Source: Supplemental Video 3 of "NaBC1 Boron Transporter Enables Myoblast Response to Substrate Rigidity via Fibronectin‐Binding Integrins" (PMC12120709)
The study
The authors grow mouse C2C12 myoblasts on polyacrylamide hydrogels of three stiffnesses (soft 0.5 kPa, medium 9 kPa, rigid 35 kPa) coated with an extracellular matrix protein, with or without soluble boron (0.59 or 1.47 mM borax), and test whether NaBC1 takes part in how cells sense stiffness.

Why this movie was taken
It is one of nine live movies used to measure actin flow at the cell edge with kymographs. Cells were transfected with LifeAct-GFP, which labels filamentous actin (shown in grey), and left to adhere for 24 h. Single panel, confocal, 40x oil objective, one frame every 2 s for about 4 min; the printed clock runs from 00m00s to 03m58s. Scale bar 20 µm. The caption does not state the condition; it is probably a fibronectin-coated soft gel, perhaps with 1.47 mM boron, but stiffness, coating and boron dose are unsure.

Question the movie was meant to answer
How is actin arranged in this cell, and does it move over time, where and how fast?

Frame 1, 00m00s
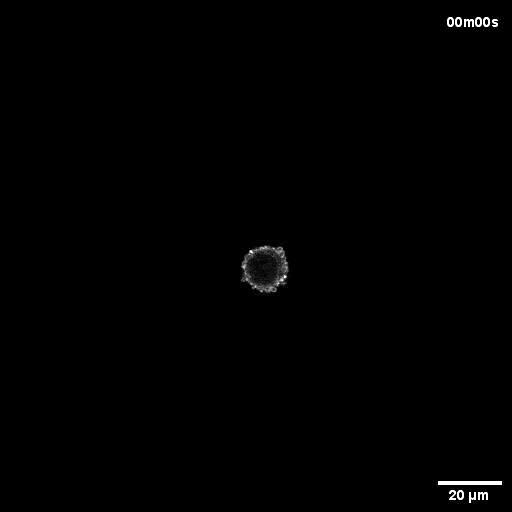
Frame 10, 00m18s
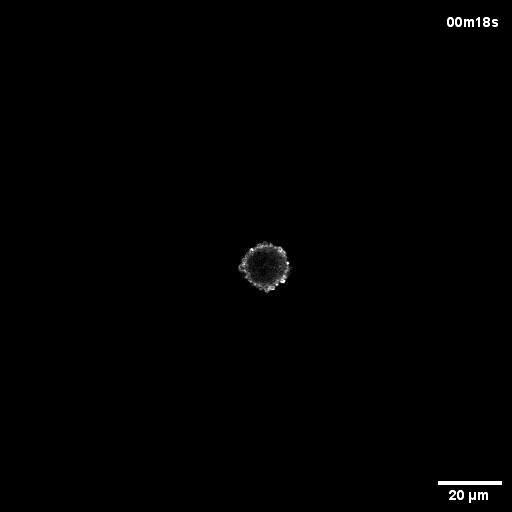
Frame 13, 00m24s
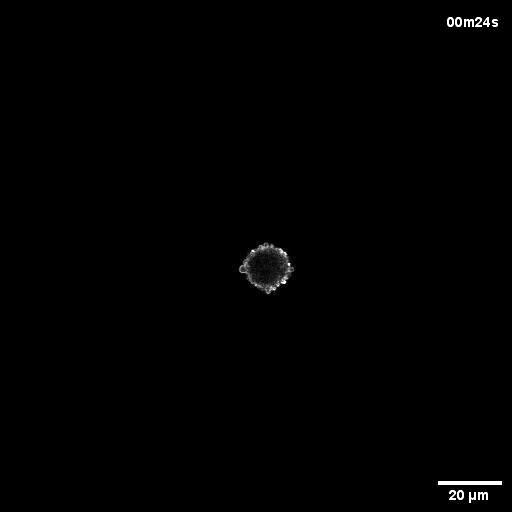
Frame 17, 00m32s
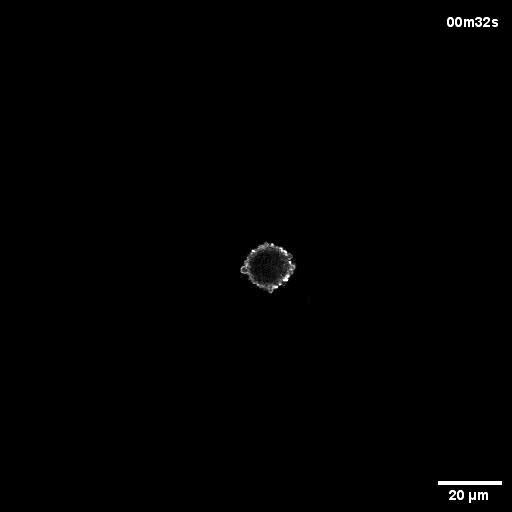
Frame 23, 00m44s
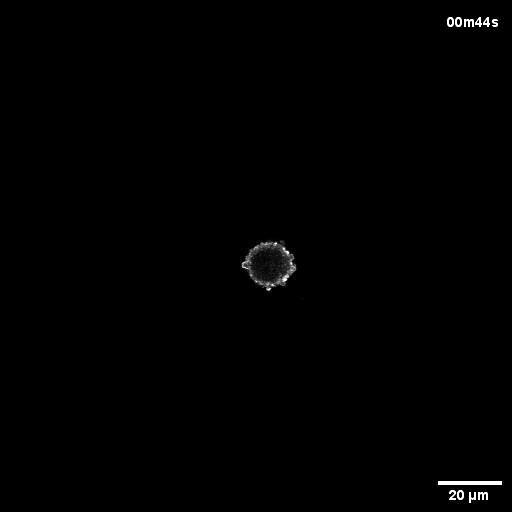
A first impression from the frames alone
A persistently blebbing round myoblast is used in an actin-flow data set, so its edge kymograph would report blebs and body motion and not clutch-coupled rearward flow. Frames show a closed LifeAct shell 13-14 µm across for the full 4 min, with dim bulges that gain actin rims, compact into knobs and draw back. No lamellipodium, stress fibres or sustained rearward flow appear in this section. Molecular-clutch analysis normally assumes a spread edge with actin polymerising against adhesions. Inference: slopes in a kymograph of this cell would mix bleb expansion (about 0.1-0.3 µm/s), retraction (about 0.03-0.06 µm/s), rocking and drift. If round cells are unevenly distributed among stiffness or boron conditions, reported flow differences could partly reflect a switch between blebbing and spread states. The condition here is unsure.

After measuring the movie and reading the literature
Round, blebbing cells sit behind "fast actin flow"
In one movie from a set used to measure inward actin flow, the muscle precursor cell is a round, bubbling ball whose edge moves in about as often as out, so a speed read from this edge would mostly describe drift and bubbles; whether this affected the published values is untested.

Two tests that matter most could not be run. The authors' kymograph lines are not published in anything I opened, and the plane under the cell was not imaged. So the effect on the published numbers is untested.

What is seen is clear. A spread cell pulls actin inward against adhesions; a poorly attached one can round up and push out blebs, which a new actin cortex draws back. The Video 3 cell is the second kind: in 120 of 120 frames it is a closed, nearly circular shell, 16.4 µm across with blebs, without a visible lamella or stress fibre in this section. Bleb speeds are lower than the first reader estimated.

I drew 58 lines across its edge. Of 283 streaks, 147 ran inward and 136 outward, at 23 and 24 nm/s. A frozen image carried along the cell's path gave 138 and 127; static noise gave 7 and 5. Registration left 99 and 86, so shape changes add to drift. Longer streaks ran at 28 nm/s inward and 30 outward. Bright synthetic streaks were recovered correctly. For this cell, edge slopes thus mostly describe drift and bleb cycles.

Several results limit that. Two of three spread cells (Videos 4 and 9) also lack inward bias, so my detector may miss faint real flow; Video 6 does show one. Video 2, a strongly blebbing round cell, has a clear inward excess (118 of 148), which looks in its kymographs like retracting blebs, though I did not match streaks to blebs one by one. Video 1, round but spiky, has only two long inward streaks.

Shape divides the six movies seen: three round, three spread. Videos 5, 7 and 8 were not opened. By shape, Videos 1-3 are probably the soft gels, where the paper reports round cells and about 38 nm/s against 5-8 on stiffer gels. The same split appears on laminin and after silencing. The text reads it as clutch release. I found no drift correction in the Methods read and no mention of blebs.

The paper's own counter-evidence is strong: cells with talin-vinculin linkage blocked stay spread on stiffer gels and flow at 28 nm/s. Known flow speeds also include 38 nm/s.

The observation is confirmed for this cell. The kymograph warning is supported for Video 3 only; extending it to the soft-gel data is a possibility, at about one in three. The boron comparison among spread cells is not affected. Blebs in poorly spread cells are known. A basal z-stack with drift-corrected kymographs would settle it.

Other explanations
Rivals for the published soft-gel values; all untested.
1. Genuine clutch-off flow at sites chosen by the authors or in a basal lamella (about 35%). For: VD1 cells, spread on medium and rigid gels, flow at about 28 nm/s, and 38 nm/s lies within known flow speeds. Against: no lamella in this section of Video 3 and no inward excess there (147 of 283).
2. A mixture of true cortical flow and bleb or body motion (about 25%). For: Video 2 has an inward excess (118 in, 30 out; registered 170 and 85) which its rigid-drift null lacks (158 and 165), and its kymographs show rims moving in. Against: rim movement and actin flow within the rim were not separated, and I did not match each streak to a bleb.
3. Dying or unattached cell, as a cause of the blebs (about 15%). For: round, blebbing. Against: the paper reports viability above 95% and round shape as usual on soft gels; intensity is stable. No death marker in the movie.
4. Imaging artefact as the cause of the edge movement (below 3%): static noise gives 12 streaks against 283.

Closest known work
Nearest: PMC12120709 (source, opened) reports rounding and fast flow on soft gels; no bleb or drift caveat found. PMC4632591 (opened, passages): blebs expand in 10-30 s and a reformed cortex retracts over 1-2 min; same cycle, a model, no kymograph-flow issue. PMC4072770 (opened, passages): small bleb-like protrusions (under 1 µm, under 2 min) are seen especially in poorly spread MCF10A cells; same link with poor spreading, no stiffness-flow comparison. PMC2535565 (opened, passages): kymograph flow of 0.5-7 µm/min in lamellipodia and 0.05-2.5 in lamella, about 8-117 and 1-42 nm/s; so 38 nm/s alone cannot tell flow from blebs. PMC12849310 (opened, passages): detached Dictyostelium cells have true cortical retrograde flow, a warning against assuming round cells have none. PMC9053814: abstract only, a plugin for blebbing cells. Left as new: only the measured in/out balance and drift null for this one movie. The search covered titles and abstracts of open papers.

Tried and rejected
Rotation as a main cause: about 3 deg per 60 s. Round cells confounding the boron comparison: the paper's soft cells are round at every boron dose and soft flow is flat, so that part of the reader's worry is not supported. Bleb differences between Videos 1-3 as a boron effect: one cell each, unlabelled. Using absence of inward bias as a mark of blebbing cells: rejected, Videos 4 and 9 also lack it. Recovering the published 5-8 nm/s in spread cells: short-run medians 12-13 nm/s, set partly by my 0.31 µm minimum step; the 9 runs of at least 100 s had medians 3.6-8.9. Weak inward excess in registered Video 1 (37 in, 21 out) was not tested further. The crop in a check missed the cell.

